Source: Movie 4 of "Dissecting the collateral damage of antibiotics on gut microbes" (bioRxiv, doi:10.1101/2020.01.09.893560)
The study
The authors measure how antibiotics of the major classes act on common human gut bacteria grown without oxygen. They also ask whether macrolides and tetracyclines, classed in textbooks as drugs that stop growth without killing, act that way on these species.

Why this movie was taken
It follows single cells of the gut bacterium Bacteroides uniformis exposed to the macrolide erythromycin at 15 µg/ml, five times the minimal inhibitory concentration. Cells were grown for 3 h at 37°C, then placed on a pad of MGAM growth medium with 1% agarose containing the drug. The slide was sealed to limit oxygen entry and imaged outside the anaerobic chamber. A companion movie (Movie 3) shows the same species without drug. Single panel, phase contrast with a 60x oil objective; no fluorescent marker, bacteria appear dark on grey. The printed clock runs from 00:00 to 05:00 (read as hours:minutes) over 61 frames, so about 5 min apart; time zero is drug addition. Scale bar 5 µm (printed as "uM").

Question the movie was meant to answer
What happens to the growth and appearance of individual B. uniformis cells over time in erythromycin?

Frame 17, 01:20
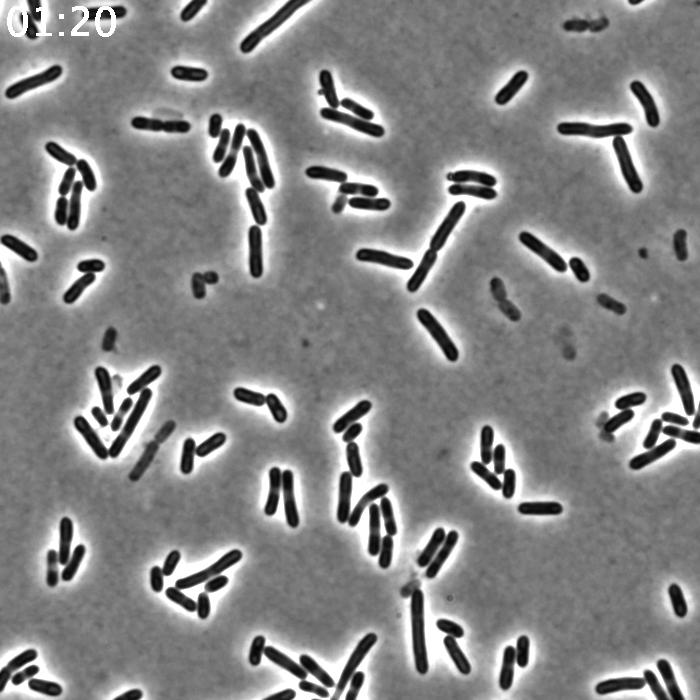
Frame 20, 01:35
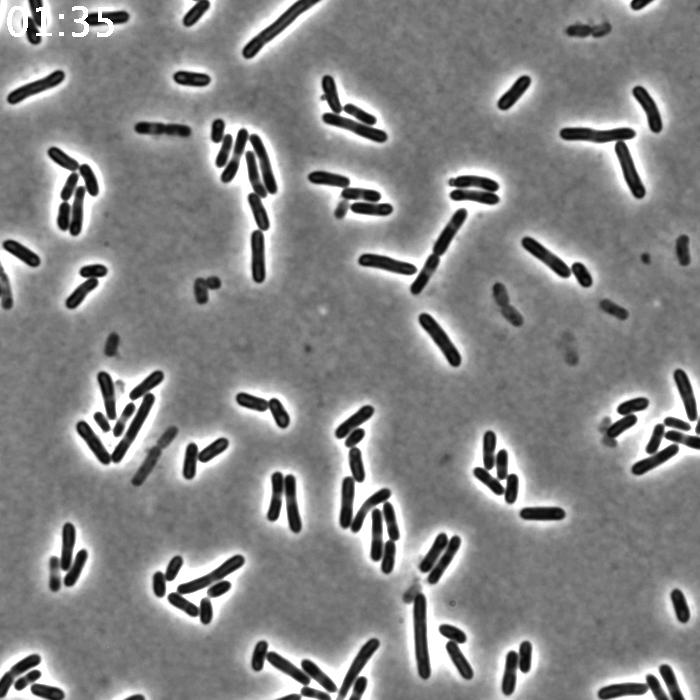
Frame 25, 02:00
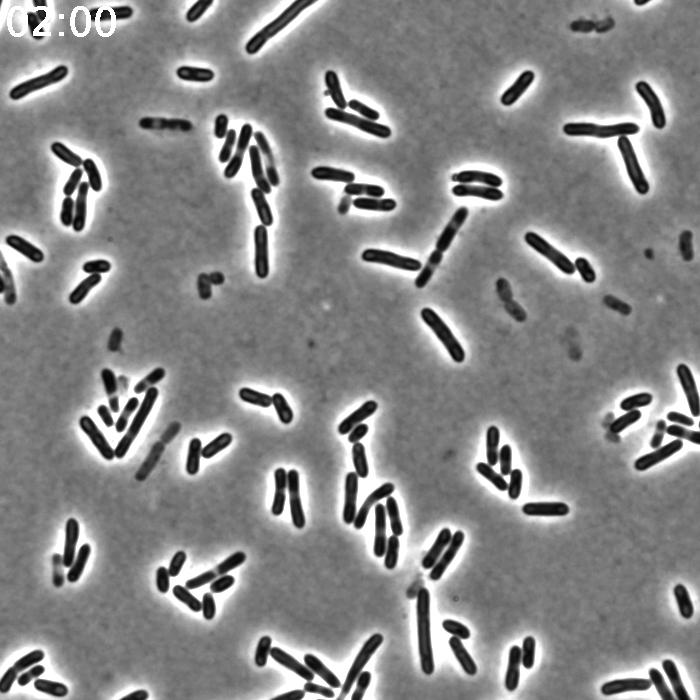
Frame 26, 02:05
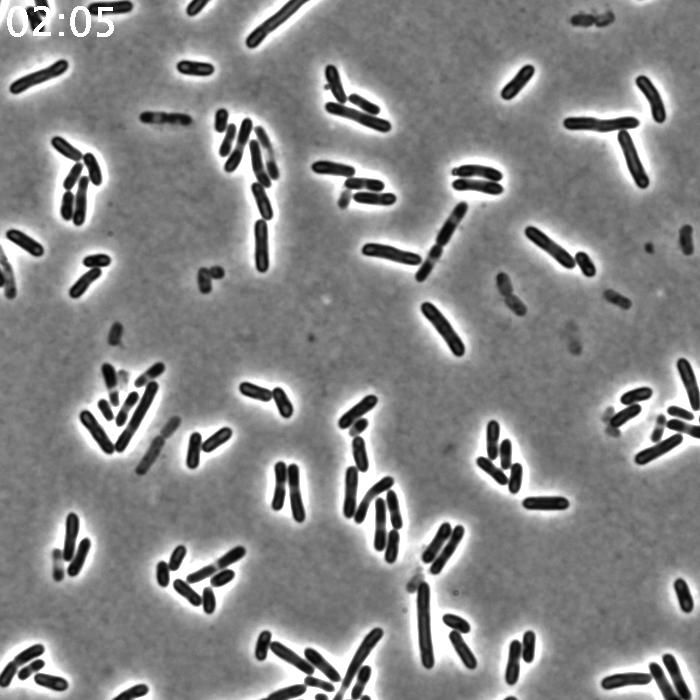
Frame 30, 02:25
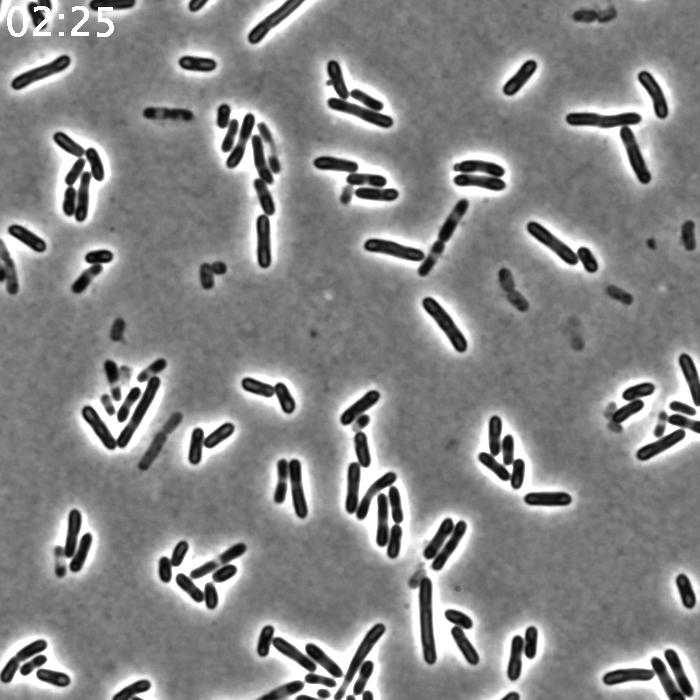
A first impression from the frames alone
Abrupt banding that then stalls: cytoplasm breaks into dense plugs inside a standing rod outline. Seen: dark rods acquire pale gaps within 5-10 minutes, lose halo, then keep nearly the same pattern for hours, with little visible bursting. Established: translation-block nucleoid compaction in E. coli occurs within minutes, much sooner than this. Inference: the inner membrane fails or shrinks away from the wall, turgor is lost and the remaining cytoplasm gels or condenses into plugs. A macrolide does not target the envelope, so the step linking ribosome blockade to a sudden envelope or osmotic failure is unexplained. The stall suggests a stable end state rather than ongoing lysis.

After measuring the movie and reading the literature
Drugged gut bacteria suddenly turn into striped rods
In one movie each of two Bacteroides species, cells that have stopped growing in erythromycin change abruptly, mostly within 10 minutes and at different times in different cells, into dark lumps separated by pale gaps, and this striped pattern then usually lasts to the end of the movie.

The main limit comes first: these cells carry no membrane, DNA or permeability label, so why they band is untested here.

What is seen: Bacteroides uniformis in erythromycin elongates for about an hour and a half, then stops. Pale, dark-rimmed cores form gradually. Then the cell changes abruptly into dark plugs separated by grey gaps. Of 30 hand-placed axes, 26 had a clear step, and in 24 of these at least 80% of the change fell within two 5-minute intervals; only two managed it in one. Last pre-event frames run from 16 to 57. B. vulgatus does the same in the one other drug movie (17/21 axes). The two drug-free movies do not show it in sparse early frames, but they have few isolated rods and end before most drug events.

'Stalls' is mostly right. The pattern is kept (r at least 0.77) to the last frame in 15/18 cells and in 16/16 of B. vulgatus (at least 0.80). Three cells changed, one losing its gaps near frame 51. The outline is not fixed: cells shorten by 4-10% and plug contrast rises. Halo loss is clear by eye but my measure was mixed.

I asked whether the earlier pale cores predict the plugs. In Movie 4 the profiles before and after are inversely related in 21/26 cells, more than for shuffled cells (p=0.003) or mirror-flipped profiles (p=0.016). But only 14/26 are clearly negative, the gap site is at chance (14/26), and in Movie 2 the relation is no stronger than shuffling (p=0.45). This is a lead, not a result. The halo test meant to identify the cores failed its calibration.

The best explanation is envelope leakage followed by cytoplasmic retraction and condensation. Supporting it are the abruptness, later shortening, a bleb at one event and propidium staining of treated B. vulgatus. Against a simple version, length does not fall at the step itself, and most cells viewed show no bleb. Colony counts in liquid fall well before the usual banding time, so banding may follow loss of viability rather than cause it.

The source names blebbing, cytoplasmic shrinkage and lysis, and pictures banded cells in Fig. 2e, apparently including one from this movie. Wong et al. described the same condensation in E. coli with other drug classes and showed membrane retraction. What remains is the per-cell timing and persistence in two Bacteroides species under a macrolide: a new case of a known kind. The next test is DNA, inner-membrane and permeability dyes through the step, with sparse non-growing drug-free cells for five hours.

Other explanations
1. Nucleoid compaction by translation block: under 5% for the abrupt step (too late, too sudden), about 15% for the slow pale cores; nucleoids do have low refractive index. No DNA stain.
2. Bands as a phase-contrast reversal of an earlier density pattern: about 20% as a contributor. For: pre/post profiles anticorrelate in 21/26 and 14/17. Against: the halo test gave the opposite sign (median r -0.41) and failed its own calibration; gap sites were darker than the cell median beforehand in only 14/26 and 9/17, i.e. chance.
3. Oxygen or light damage rather than drug: about 10%. Against: controls grow to confluence and drugged liquid cultures lose OD and CFU. Not excluded, because there is no late sparse control.
4. Focus or display artefact: under 3%; cells in one field change at different frames, though several share a frame (four axes at 41 in Movie 4, three at 32 in Movie 2), which I did not test for clustering.
5. Division septa seen as gaps: contributes to a minority; pre/post correlation above 0.3 in 4/26 and 3/17.

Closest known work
PMC8055701 (opened; Wong et al. 2021), nearest. Same: cytoplasm 'fragments and grows denser', phase-light regions between darkening ones, over about 1 min, tens of minutes to hours after drug, with labelled inner-membrane retraction; also seen anaerobically. Different: E. coli and B. subtilis, aminoglycosides and fluoroquinolones; about 90% of condensed cells later lysed. Left as new: a macrolide in two Bacteroides species (already pictured by the source), with per-cell timing and mostly persistent bands within 5 h.
PMC11153495 (opened): tetracycline kills E. coli ED1a with wobbling membranes; no banding in the passages read.
PMC3869158 (opened): E. coli 'leakers' that stay phase dark versus bursting cells after osmotic downshock.
PMC11205073 (opened): nucleoid as a low-refractive-index zone.
The journal version of the source was not found in the searches.

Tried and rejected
Automatic rod segmentation kept only 4 and 3 cells, with misplaced axes and a false event; axes were then placed by hand, so cell choice is not blind. Events before frame 9 and weak steps were dropped (4/30 and 4/21 axes). The halo-density test failed its positive control. The isolated-cell subset was chosen by eye after the main test. Rejected readings: fixed rod outline (cells shorten), complete stall (3/18 patterns change), plug sites firmly predicted (gap-site test at chance; no cell-specific signal in Movie 2), and focus or display change as the cause.

